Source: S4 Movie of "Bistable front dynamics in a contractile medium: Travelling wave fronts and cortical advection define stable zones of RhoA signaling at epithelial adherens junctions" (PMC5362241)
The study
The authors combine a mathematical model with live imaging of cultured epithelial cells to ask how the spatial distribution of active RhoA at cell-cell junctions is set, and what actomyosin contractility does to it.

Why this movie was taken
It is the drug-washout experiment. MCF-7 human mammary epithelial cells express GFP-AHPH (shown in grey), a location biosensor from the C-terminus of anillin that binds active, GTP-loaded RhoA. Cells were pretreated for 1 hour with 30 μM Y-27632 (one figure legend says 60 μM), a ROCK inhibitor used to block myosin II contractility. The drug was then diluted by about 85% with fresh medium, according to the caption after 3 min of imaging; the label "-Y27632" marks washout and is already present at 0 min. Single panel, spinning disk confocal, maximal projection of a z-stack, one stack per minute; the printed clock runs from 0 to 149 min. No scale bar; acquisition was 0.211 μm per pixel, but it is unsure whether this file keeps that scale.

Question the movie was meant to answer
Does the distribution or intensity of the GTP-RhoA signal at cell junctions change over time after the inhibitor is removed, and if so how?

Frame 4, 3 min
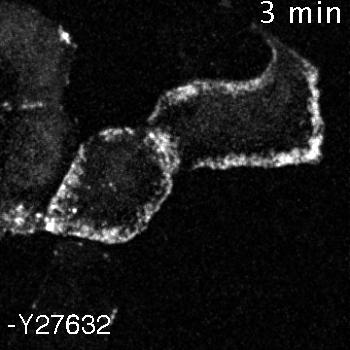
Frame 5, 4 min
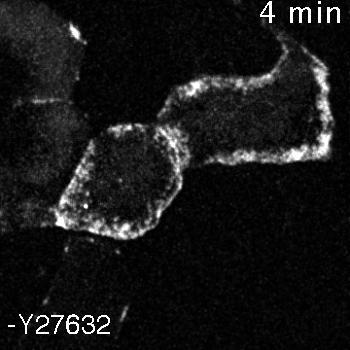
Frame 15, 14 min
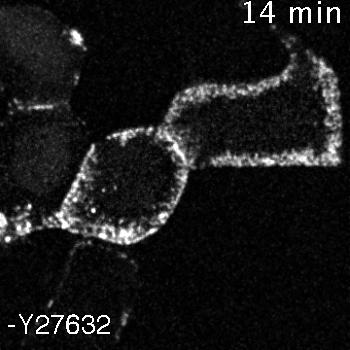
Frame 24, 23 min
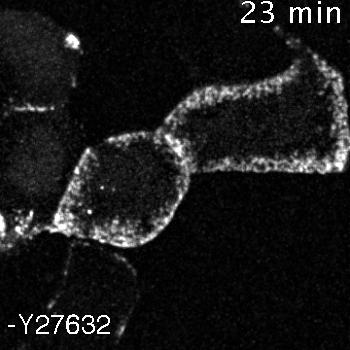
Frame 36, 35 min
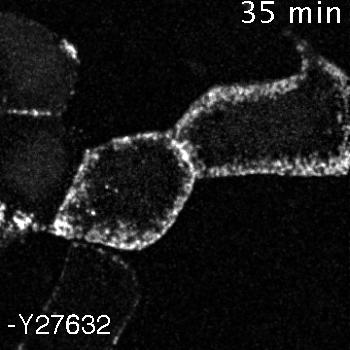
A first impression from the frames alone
Dilution is followed by a RhoA gain and a wider zone before any net confinement. Seen: between about 4 and 8 min the larger cell's interior haze falls, and its bands then gain signal. Its upper band goes on widening to about 35 min. This is opposite to the final direction. Inference: biosensor may move from cytosol to cortex as RhoA is newly loaded, for example because partial ROCK recovery first protects RhoA from its inhibitor and only later restores flow or tension. Established knowledge: serum lipids such as LPA activate RhoA, so fresh medium itself could cause this burst if it contained serum. Refocus at medium addition may explain the earliest step but fits the slow widening less well.

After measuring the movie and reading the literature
Early RhoA jump after washout may be refocusing
Adding fresh medium changed the picture abruptly within two minutes, probably in large part because the sampled depth shifted, so an early rise in active RhoA is not shown; afterwards two borders of one cell widened for 20 to 35 minutes before narrowing again.

What decides the cause could not be tested: there are no z-stacks, no mock medium exchange, no inert marker and no second washout movie. What follows separates what is seen from what is inferred.

The first reader saw the larger cell's interior darken after dilution, its bands gain signal, and the upper band widen until about 35 min, and suggested that biosensor moves from cytosol to cortex.

Seen: interior haze falls sharply in 2 of 2 high-expressing cells at 4-5 min, and in 0 of 2 low expressors beyond their normal variation. The band gain is mixed. Of 15 tracked structures 6 step beyond later variation: both interiors fall, three edges rise, and the larger cell's upper band falls rather than gains. The field jumped sideways by about 11 px one minute earlier. The texture of one low-expressing cell changes at exactly these two intervals, 0.78 and 0.80 against 0.89-0.95, and the larger cell's interior at one of them; the other two patches show little. S2 and S3, with fluid added at 3 min, and untreated S1 show no such step.

Inferred: a shift in sampled depth as medium was added is the likeliest main cause of the step, about 0.65. The unchanged haze of low expressors and the unchanged width of their junction speak against it, and real transfer to the cortex keeps about 0.25. Serum alone is a weak explanation because pretreatment used movie medium, which contains 5% serum.

Seen: both larger-cell borders that could be followed widen and then narrow. The upper band first narrows from 11.7 to 9.1 px, reaches 14.4 px at 30-35 min, and is 11.5 px by 45-54 min; the lower peaks at 13.0 px at 20-24 min. Neither small-cell edge followed long enough widens lastingly. Summed signal of the two bands is nearly constant to 36 min, so a net gain is not shown. Speckles in the upper band move away from the edge until about 55 min and stop late in the movie; the lower band's apparent drift is explained by its advancing edge. The method has a trust limit near 0.4 px/min.

Inferred: residual inhibitor, about 5 uM from the stated volumes, may let spread continue for a while. Cell spreading and slow focal relaxation remain serious rivals.

The paper reports progressive narrowing and a slight intensity increase. Fig 7E shows no average widening; Fig 7F plots an early intensity rise. Its marked junction is on the small cell, and Fig 8 simulates drug addition only. What remains new is a one-cell lead on a delayed, border-specific confinement.

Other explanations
A. Real cytosol-to-cortex transfer or new RhoA loading (first reader): about 0.25 as main cause of the step. For: haze falls in 2 of 2 high expressors and 0 of 2 low expressors, and 3 edges rise beyond range. Against: larger cell's upper band falls, its lower band does not step, texture of the lower low expressor changes. Needs mock exchange and inert marker; not run.
B. Serum/LPA or osmotic effect of the fresh medium, as the trigger of A: about 0.05 within A. Movie medium has 5% serum and pretreatment was in movie medium. S2/S3 additions gave no jump, but with ROCK inhibitor, so this does not exclude it.
C. Spreading or tilt as cause of the slow widening: about 0.35. The lower edge advances about 0.4 px/min, equal to its speckle drift 0.45; the upper edge is almost still at 12-40 min.
D. Slow focus relaxation as cause of the widening: about 0.2. Interior haze partly returns in parallel and the upper band was first narrowed by the step. Needs z-stack.
E. Bleaching: cannot give a step up or a widening.

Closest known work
PMC5362241 (opened), nearest: the same movie; outward spread of GTP-RhoA under Y-27632 and narrowing on washout. Left as new: only a delay with transient widening on 2 borders of one cell. PMC5629210 (opened by passages): GFP-AHPH junction/cytoplasm ratio; no washout passage returned. PMC5943362 (opened by passages): thermal drift and uneven slides move focus in time lapse; not medium addition. PMC6302171 (abstract only): LPA activates RhoA and recruits a different protein to the membrane. 7 searches returned no ROCK-inhibitor washout with early gain and widening; this is a limited search.

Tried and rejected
My first statement that every cell changed together was too wide: a check shows 6 of 15 boxes and a check shows 2 of 4 patches. A check's 4-5 min texture match hit its search limit; repeated with a wider search it rose from 0.70 to 0.80, still the lowest with 0.78. Automatic masks failed before 6 min. Haze-subtracted band integrals gave a false upper gain. Junction width as a focus measure was uninformative. Speckle drift at 0-5 min crosses the jump and is not used; S2 outer-border drift was unusable because the edge moved fast.

